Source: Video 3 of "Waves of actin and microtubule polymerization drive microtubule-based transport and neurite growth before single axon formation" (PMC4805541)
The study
The authors culture hippocampal neurons from embryonic day 18 rats and film them as they extend several neurites, before and around the time one becomes the axon. They study how actin, microtubules and microtubule-based transport behave in neurites, and how this relates to neurite length.

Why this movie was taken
It is part of the basic description of the culture. Most live movies in the study use F-tractin, a marker of filamentous actin; this neuron instead expresses only Lyn-mCherry, a plasma membrane marker, as a comparison. No drug treatment is stated. Single panel, one neuron, shown in inverted grey scale (darker = more marker signal). It was filmed on day 2 in culture (DIV2), under CO2 in standard Neurobasal culture medium. One image every 5 min, 144 frames, printed clock 0 to 715 min (about 12 h); playback 5 frames per second. Scale bar 40 µm. The exact microscope and objective for this movie are not stated.

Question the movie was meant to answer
With only a membrane marker, what changes in shape and signal, if any, can be seen along the neurites and at their tips over time?

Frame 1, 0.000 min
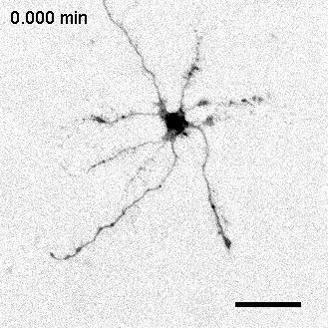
This rat hippocampal neuron is building its first processes. Microtubules support each neurite shaft and serve as tracks for motors bringing material from the cell body, while actin drives protrusion at the growth cone on the tip. In cultures like this one, several neurites alternately extend and retract until one grows steadily as the axon. Growth-cone-like, actin-rich swellings called waves are also known to travel from the soma toward the tips. Lyn-mCherry is anchored in the plasma membrane, so it reports how much membrane lies at each spot, and tests whether such shape changes appear without an actin marker.

The neuron is already well polarised in length but not clearly committed: about eight neurites radiate from the soma. One reaches roughly 100 µm or more, another leaves the field, and others are much shorter or faint. The soma saturates because its thick body stacks membrane in the light path. Several shafts carry frayed, membrane-rich patches partway along, notably on the neurites opposite each other across the soma, and one long neurite ends in a compact swelling, probably its growth cone. The mid-shaft patches could be travelling waves, stationary varicosities or branch points; a single frame cannot tell, and movement will decide.

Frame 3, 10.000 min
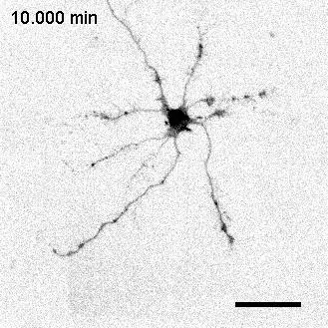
The neuron is sending membrane-rich swellings outward along some of its neurites, which settles part of the earlier question: at least some mid-shaft patches are travelling waves. After allowing for the drift of the whole cell, the frayed patch on the upper neurite has moved about 10 µm away from the soma. The neighbouring long neurite thickened at its base, and a compact swelling with short filopodia-like spikes now sits over 10 µm up the shaft. These speeds, about 1–2 µm/min, are at or below the 2–3 µm/min reported for actin waves elsewhere (PMC5741660) and far slower than typical kinesin-driven vesicle transport. Local actin-driven protrusion therefore probably spreads the membrane as the swelling advances, though Lyn-mCherry cannot show actin itself.

The other neurites act independently. Two patches beside the soma creep outward only a few micrometres, the opposite patch loosens and dims, and the downward neurite's terminal swelling separates into two. No tip has clearly advanced.

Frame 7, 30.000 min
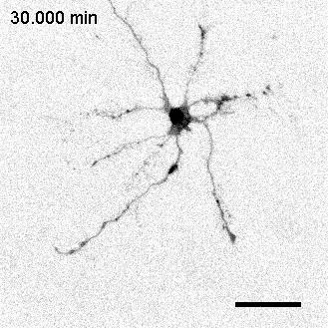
The neuron launches a new membrane swelling and delivers older ones to neurite tips, so the swellings seem to be repeated, outward-moving events. The longest fully visible neurite has no swelling near its base at 20 min. A compact one appears there by 25 min and advances about 13 µm by 30 min, becoming denser. At roughly 2.5 µm/min, this still suits an actin-driven wave better than fast vesicle transport, though actin itself is unseen.

The upper neurite's patch reaches its tip, which spreads by 15 min and later forms a dense forked growth cone. The downward neurite's two terminal swellings merge into one broad cone. Neither tip clearly extends, so arrival enlarges the growth cone without immediate lasting growth here. On the neurite leaving the field, the swelling travels about 20 µm between 10 and 20 min, then becomes indistinct, probably by dispersing.

Beside the soma, the slow swelling on the upper sibling of the branched neurite expands and bends toward the neighbouring neurite until they appear to touch; contact, crossing and adhesion cannot be distinguished.

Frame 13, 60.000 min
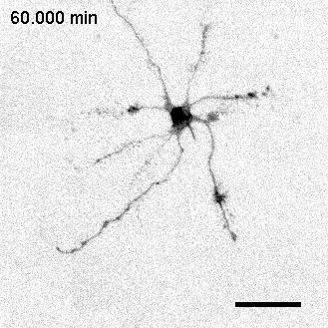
The neuron keeps sending membrane swellings down separate neurites, and these do not always reach the tip. On the longest fully visible neurite, the swelling travels at about 3 µm/min until 45 min, then flattens into a slight shaft thickening by 50 min without enlarging the tip.

Beside the soma, the upper sibling and the neighbouring neurite separate by 40 min, so any adhesion was temporary. At the same time a broad frayed swelling appears at the branch point, closer to the soma than the one seen at 35 min. It may be the old swelling pulled back or a new one from the soma; images 5 min apart cannot tell. By 50 min a dense swelling enters the downward branch and runs roughly 35 µm in 10 min, becoming spiky, probably the branch-point swelling taking that route. The neighbouring neurite thickens at its root at 35 min, and a fresh swelling moves out along it from 40 min at a little over 1 µm/min.

The neurite on the opposite side of the soma thickens at 55 min and forms a dense swelling by 60 min, while the soma extends a short spike. The upper growth cone thins with no clear length gain, so its enlargement was transient.

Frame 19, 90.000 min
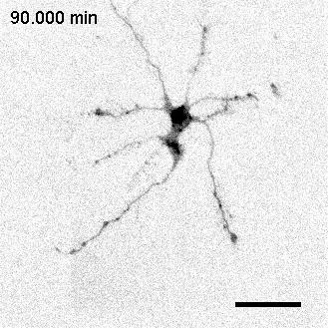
The soma itself now turns protrusive and feeds a large membrane swelling into the longest fully visible neurite. Its short spike becomes a small ruffle by 70 min, and a broad frill spreads along that side of the cell body by 80 min. By 85 min a sheet covers the neurite's base, and by 90 min it has condensed there. This suggests waves can begin as actin-driven ruffling at the soma edge, though this marker cannot show actin or prove continuity from the first ruffle. The neurite's base loses its kink, but its distant tip does not advance.

The downward swelling covers about 20 µm in 5 min, reaches its tip, spreads, then rounds into a compact bulb, again without lasting extension. On the opposite neurite, the swelling moves about 18 µm by 75 min, then slows. The upper sibling's swelling elongates and meets the neighbouring neurite again by 80 min. Beyond that neighbour's tip, a membrane patch now looks isolated; it may be shed or joined by an undetectably thin strand.

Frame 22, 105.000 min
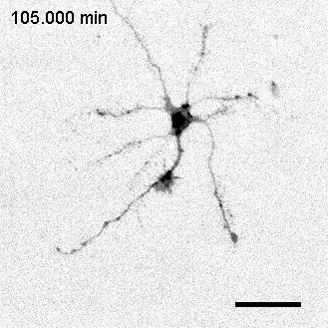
The neuron turns the sheet at the base of its longest fully visible neurite into a discrete, growth-cone-like wave that leaves the soma. The sheet mostly spreads until 95 min, its dense core moving only about 2 µm. By 100 min it has detached from the cell body and sprouted filopodia-like spikes, and by 105 min it is a one-sided fan roughly 20 µm further out, moving close to 2 µm/min. The fan and spikes suggest branched and bundled actin pushing the membrane, which Lyn-mCherry cannot confirm. This strengthens the idea that soma-edge ruffling seeds waves.

Behind the wave, the shaft stays thicker than ahead of it, possibly making room for microtubules. The adjacent side neurite now joins the soma directly, as the sheet at its root has cleared. The distant tip has not yet responded.

A small dense knob grows on the opposite side of the soma from 95 min, perhaps a new ruffle. The opposite neurite's swelling and the upper sibling's patch thin out, while the downward bulb holds.

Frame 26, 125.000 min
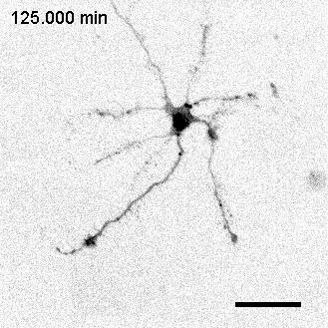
The neuron carries its new wave almost the whole way along the longest fully visible neurite, and starts a second at the branched neurite. The first advances about 60 µm in 20 min, near 3 µm/min without slowing, so it sped up after leaving the soma. It keeps remaking its fan and spikes, some trailing behind, as expected if actin at its front turns over while it moves rather than riding as fixed cargo. The shaft behind stays thickened, so the widening outlasts the wave's passage. About 20 µm of curled distal neurite remains ahead, and the tip has not moved.

The soma puts out a curved spike at 115 min, a sheet covers the nearby branch point at 120 min, and a compact swelling enters the downward branch by 125 min. This second ruffle-then-wave sequence supports soma-edge seeding. The upper sibling fades, so the branches share waves unequally, for unknown reasons.

The knob on the soma elongates into the base of the adjacent neurite, which thickens, possibly a third launch.

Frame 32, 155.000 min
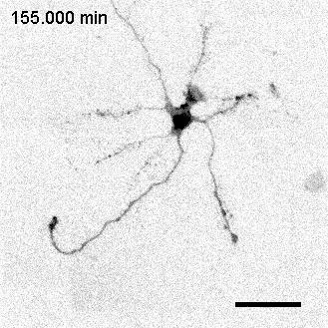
The neuron now couples a wave's arrival to lasting neurite extension for the first time. On the longest fully visible neurite, the wave enters the curled distal segment at 130 min and spreads into a spiky growth cone at the tip by 135 min. The tip then advances close to 20 µm by 155 min, near 1 µm/min, as the cone condenses. Probably the arriving actin boosts protrusion while microtubules fill the new shaft; neither is labelled. A smaller follow-up wave leaves the same neurite's base at 140 min but is lost by 155 min.

The downward wave runs at about 3.5 µm/min until 135 min, then stretches out and disperses short of the tip, which stays put. The next swelling at the branch point takes the upper sibling instead and reaches the neighbouring neurite by 155 min, so branch choice varies between waves.

The soma's knob did not launch a clear wave into the sideways neurite, as I suggested; a broad sheet instead spreads at the adjacent upper neurite's base from 150 min.

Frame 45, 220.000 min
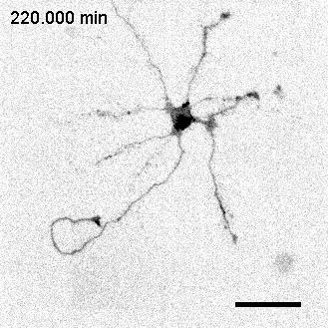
The neuron sends a second wave to a tip that then extends, which strengthens the link between arrival and growth. By 165 min the sheet at the upper neurite's base has condensed into a spiky swelling. It leaves a thickened shaft behind, travels at about 1–1.5 µm/min, and reaches the tip by 190 min. The tip then turns sideways and adds roughly 14 µm by 210 min before pausing.

The longest fully visible neurite also keeps growing, by around 30 µm, with no new wave seen along its shaft. Extension can therefore outlast a wave's arrival, perhaps sustained by actin turnover and microtubule entry, both unseen. Its growth cone curves back almost to its own shaft and slows there, though contact is unproven.

The branch point launches swellings repeatedly. A faint one at 175 min and a dense one at 200 min both take the upper sibling; the latter apparently joins the neighbouring neurite by 210 min. Another sheet forms at the branch point by 220 min, while the downward tip stays put and its bulb shrinks.

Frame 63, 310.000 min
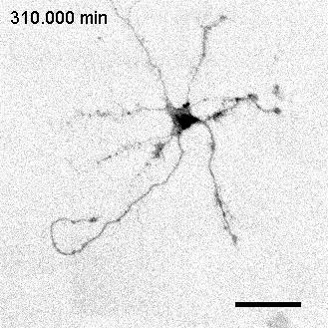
The neuron fires waves in quick succession from its branch point, and only the last is followed by real growth. Along the upper sibling, separate swellings reach the meeting point with the neighbouring neurite at about 240, 260, 275 and 300 min, moving near 2 µm/min, and later ones leave a thickened shaft behind them. The first three swell the shared tip with no more than about 3 µm of brief gain. The fourth spreads there at 300 min, and by 305 min a new process with a bulbous end reaches roughly 16 µm further, changing little by 310 min. Which neurite owns the process is unclear; earlier arrivals may have primed the site, but that is a guess.

Arrival is not sufficient elsewhere either. The branch-point sheet also feeds a downward swelling that covers about 50 µm by 235 min, near 4 µm/min, then spreads beside the tip without moving it. The longest visible neurite and the upper neurite stop extending as their growth cones shrink, so growth shifts between neurites, perhaps as actin and membrane supply runs down. By 295 min a previously quiet, faint neurite launches its own slow swelling, and by 310 min fresh ones enter both branches.

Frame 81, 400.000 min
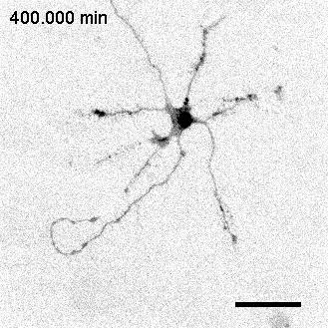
The neuron now spreads its waves across almost every neurite, and one apparently builds up a process. The faint neurite's swelling moves outward about 30 µm by 340 min, near 1 µm/min, and leaves a continuous shaft where there had been only a dotted strand. Its tip peaks at 355 min, then withdraws about 5 µm, so most of the new shaft persists, probably supported by microtubules that follow the wave.

Other arrivals add nothing lasting. The downward branch carries two waves in close succession: one covers about 50 µm from 320 to 335 min and nears the tip, which does not move, while the next enters as the first arrives and fades after 345 min. The process that grew past the siblings' meeting point shortens from 325 min and is gone by 370 min. The longest visible neurite carries a wave from 365 min at about 3 µm/min, yet loses it by 400 min far short of its tip.

A swelling enters the neurite leaving the field by 345 min and nears the field edge by 365 min, at about 2.7 µm/min. Others enter the opposite neurite by 370 min, where the swelling accelerates, and the upper neurite by 390 min. A new sheet at the faint neurite's base suggests another launch.

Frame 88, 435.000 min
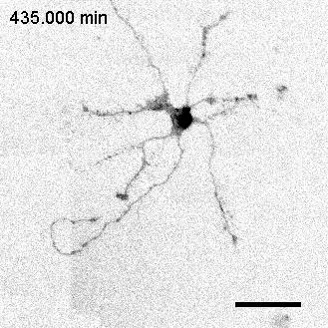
The neuron turns the sheet at the faint neurite's base into a wave that rebuilds the shaft as it passes. The sheet detaches from the soma by 405 min, and at 420 min it straddles a fork. The dense core follows the lower branch while a smaller frill on the sideways branch fades. The core speeds up to about 2 µm/min and spreads into a broad growth cone, with only about 4 µm of tip gain. It leaves a continuous common trunk, with the fork shifted outward, perhaps as the wave zippered the two shafts.

Other arrivals give little lasting growth: the upper neurite's wave, near 2.7 µm/min, lengthens its tip about 5 µm before partial withdrawal, and the opposite neurite's tip bends, thins and pulls back. The longest neurite's small wave disperses after 415 min, far short of its tip.

The soma's upper knob clears as a swelling enters the neighbouring neurite by 425 min, restoring a visible link. From 430 min a new ruffle spreads at the opposite neurite's base.

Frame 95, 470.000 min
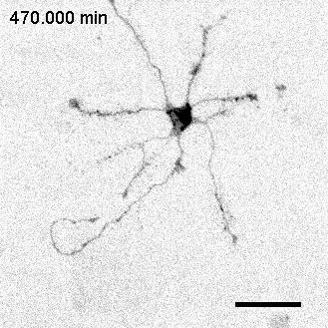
The neuron splits one soma-edge ruffle between two neurites. The sheet I placed at the opposite neurite's base also spanned the root of the neurite leaving the field, and by 440 min it has resolved into a swelling on each. One runs up the field-leaving neurite at about 2.5 µm/min, exiting view around 465 min and leaving a thickened shaft. The other starts at a similar speed on the opposite neurite, slows to roughly 1.5–2 µm/min, and reaches the tip between 460 and 465 min. That tip is about 8 µm beyond its 435 min position by 470 min, as the dense cone spreads and pales.

A third swelling enters the upper neurite from 460 min. A soma spike appears at 460 min beside the longest neurite's root and is gone at 465 min, when a spiky wave has entered that neurite; a causal link is only probable.

The neighbouring neurite's swelling reaches its tip without moving it. The faint neurite's cone collapses and its trunk thins again, so that wave's rebuilding was partly temporary.

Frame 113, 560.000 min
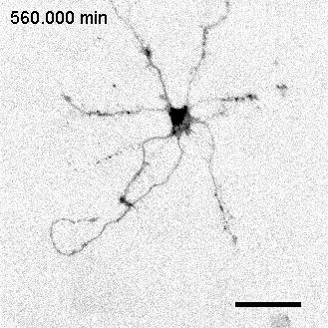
The neuron fires its next waves mostly from the side of the soma away from the branch point, and their effects on the tips differ sharply. On the upper neurite the first wave fades after 475 min, but a second, leaving from 480 min at about 2.5 µm/min, spreads at the bend by 500 min and reaches the tip. The tip then leaves the field by about 515 min, at least 10 µm beyond its 470 min position. On the faint neurite, a soma-edge sheet at 530 min becomes a dense wave moving near 1.8 µm/min. It restores a continuous shaft, reaches the tip, and by 560 min a short process of about 8 µm touches or crosses the longest neurite.

The longest neurite receives three waves, one covering about 50 µm between 530 and 545 min, but all fade well short of its tip, so its stillness says nothing about how that tip would respond. The opposite neurite's cone swells as another wave arrives, then thins with little lasting gain.

On the neurite leaving the field, a small thickening instead moves toward the soma, about 30 µm between 480 and 540 min at 0.5 µm/min, before a new outward wave travels about 37 µm by 560 min. Not all membrane movement is therefore anterograde.

Both siblings stay quiet, but the soma edge near them now ruffles, possibly preparing another launch.

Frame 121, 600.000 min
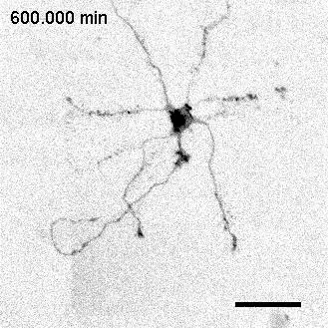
The neuron turns the soma-edge ruffling into a launch, as I suggested: by 565 min a frilled swelling leaves through the branch point into the downward branch. It travels at roughly 2–3 µm/min, leaves a more continuous shaft behind it, and by 600 min the tip has gained about 5 µm. Earlier waves here left no lasting growth, so responsiveness varies even within one neurite.

The faint neurite's wave carries its tip across the longest neurite, so crossing now fits better than a stable contact. The growth cone alternately spreads and compacts on a new shaft about 17 µm long, an average of 0.4 µm/min, slower than the wave that fed it. Microtubule entry may set this pace.

Two more launches follow. One runs along the field-leaving neurite from 580 min at about 2.5 µm/min, losing distinctness by 600 min. Another enters the longest neurite by 595 min, becoming a spiky, lobed mass and thickening its base, while its distant tip stays put. These staggered departures could reflect competition for shared actin, which this marker cannot test.

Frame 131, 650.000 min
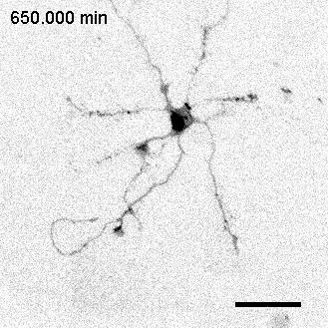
The neuron uses a wave to push out what looks like a new side branch, rather than lengthening a tip. The longest neurite's existing wave accelerates from about 2 to 3 µm/min, shrinks to a dense spot at the crossing with the faint neurite by 620 min and is then lost without advancing its tip. A second follows along the thickened shaft at roughly 2.5–3 µm/min, slows just beyond the crossing, and by 650 min sits on a stalk about 7 µm off the shaft. Its actin probably turned protrusion sideways; reports elsewhere link waves to branching. A stable branch would need microtubule entry, and the crossing leaves its parentage slightly uncertain.

The downward tip keeps growing at first, to about 10 µm beyond its 590 min position by 610–620 min. By 640 min its growth cone has withdrawn to roughly the old place, leaving a thin trailing strand, so most of this gain was temporary. That branch's next small wave is lost after 630 min.

The faint neurite's growth cone collapses and its distal shaft fades, but a soma-edge ruffle at 635 min becomes a swelling that reaches its fork by 650 min at about 1.7 µm/min, thickening the trunk. On the neurite leaving the field, one swelling leaves the base at 640 min and fades as it moves, and another stands there by 650 min.

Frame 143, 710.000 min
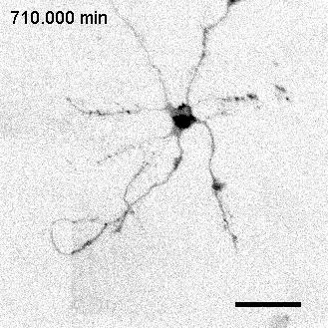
The neuron keeps firing staggered waves, and one changes my reading of the side process. The lobed bulb does not stay there: by 660 min a swelling has rejoined the longest neurite's shaft, and it creeps into the curled segment at about 1.3 µm/min. The faint neurite's wave apparently reaches the crossing by 660 min and the process by 670 min, so the process may belong to either neurite. It persists, thin, while the faint neurite's earlier tip process fades.

The soma's knob flattens, then a spiky swelling leaves along the upper neurite by 680 min at about 2.4 µm/min, restoring a continuous shaft and reaching the field edge by 705 min. The waiting swelling on the field-leaving neurite runs outward at about 2.7 µm/min until 665 min. A soma-edge sheet at 690 min precedes a dense wave in the downward branch, near 2.6 µm/min and still short of the tip. The longest neurite receives waves by 660 and 710 min, but none is seen to reach its tip, which stays put.

Seen with membrane alone, these waves cannot be an artefact of an actin marker. No neurite has clearly become the axon.

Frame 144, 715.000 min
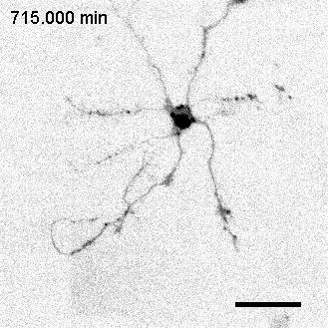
The neuron ends the movie with two waves still in transit, each remodelling as it travels. In the downward branch the compact swelling covers about 16 µm in 5 min, slightly over 3 µm/min, and opens into a lobed, spiky mass. It remains roughly 25 µm short of the tip, which has not moved. In the longest neurite the elongated swelling moves about 12 µm, near 2.5 µm/min, and becomes a one-sided fan; that tip also stays put. Such reshaping fits actin being rebuilt at the moving front rather than cargo of fixed form, but Lyn-mCherry shows only the membrane.

A small dense spot appears at the soma's lower pole, where the longest and faint neurites root, and another on the side facing the opposite neurite. They could be early ruffles, but one frame cannot show a launch. Whether either travelling wave would have extended its tip also stays open.

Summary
This neuron repeatedly builds growth-cone-like membrane swellings at the soma edge and sends them outward along its neurites, at roughly 1–4 µm/min. Ruffling preceded several launches: a sheet condensed at the base of the longest fully visible neurite by 90 min, left the soma by 100 min and reached the tip by 135 min. That tip then grew about 45 µm by 220 min. The upper neurite's tip grew after a wave arrived at 190 min and, after another, left the field by about 515 min. The faint neurite's waves rebuilt its shaft and carried its tip to the longest neurite by 560 min. Many other waves dispersed, or arrived without lasting growth, and some gains were withdrawn. One small thickening moved slowly back toward the soma, so movement was mostly but not wholly outward. Two waves were still travelling at 715 min, and no neurite had clearly become the axon. Local actin protrusion probably drives the swellings, with microtubules stabilising new shaft, but neither was labelled.

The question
The movie answers this clearly for shape and membrane signal in this one cell. Membrane-rich, spiky swellings form near the soma, travel outward, reshape as they move and often thicken the shaft behind them. Some enlarge the growth cone, sometimes followed by extension; others disperse. The series from 85 to 155 min shows launch, travel, arrival and growth; 560 and 715 min show further waves in transit. Because no actin marker is present, F-tractin is not needed to produce or see them; a lipid dye has likewise shown waves moving at 2–3 µm/min (PMC5741660). The movie only partly addresses what arrival does for length, since outcomes vary. Other work also disagrees, reporting either a small average gain per wave (PMC5372798) or no net elongation (PMC5741660). The movie cannot show actin content, local membrane addition or microtubule entry.

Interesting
1. Arrival and tip response are separable. From 310 to 715 min the longest neurite's tip stayed put despite about nine launches, but none could be followed beyond roughly two-thirds of its length, so waves may simply fail to arrive. By contrast, three waves reached the upper sibling's meeting point between 240 and 275 min with almost no gain, and only the fourth, at 300 min, was followed by a new, temporary process. Microtubule entry or adhesion may decide the response; that is a guess. Imaging microtubules alongside membrane, or activating Rac1 locally at the tip, would test this.

2. Soma-edge ruffles may seed waves and share them between neurites: the branch point's launches varied between siblings, and one sheet by 440 min supplied two neurites. The sequence is fairly convincing, causation is not. Faster imaging with local optogenetic Rac1 activation or inhibition could test it.

3. A membrane patch beyond the neighbouring neurite's tip looks isolated by 90 min, and membrane remains there, changing shape, at 715 min. It could be a shed fragment or a growth cone on an undetectably thin strand. I am unsure which; debris or another cell's process is also possible, and a second small spot enters the field at 630 min and settles beside it by 680 min. Super-resolution or correlative electron microscopy would decide.

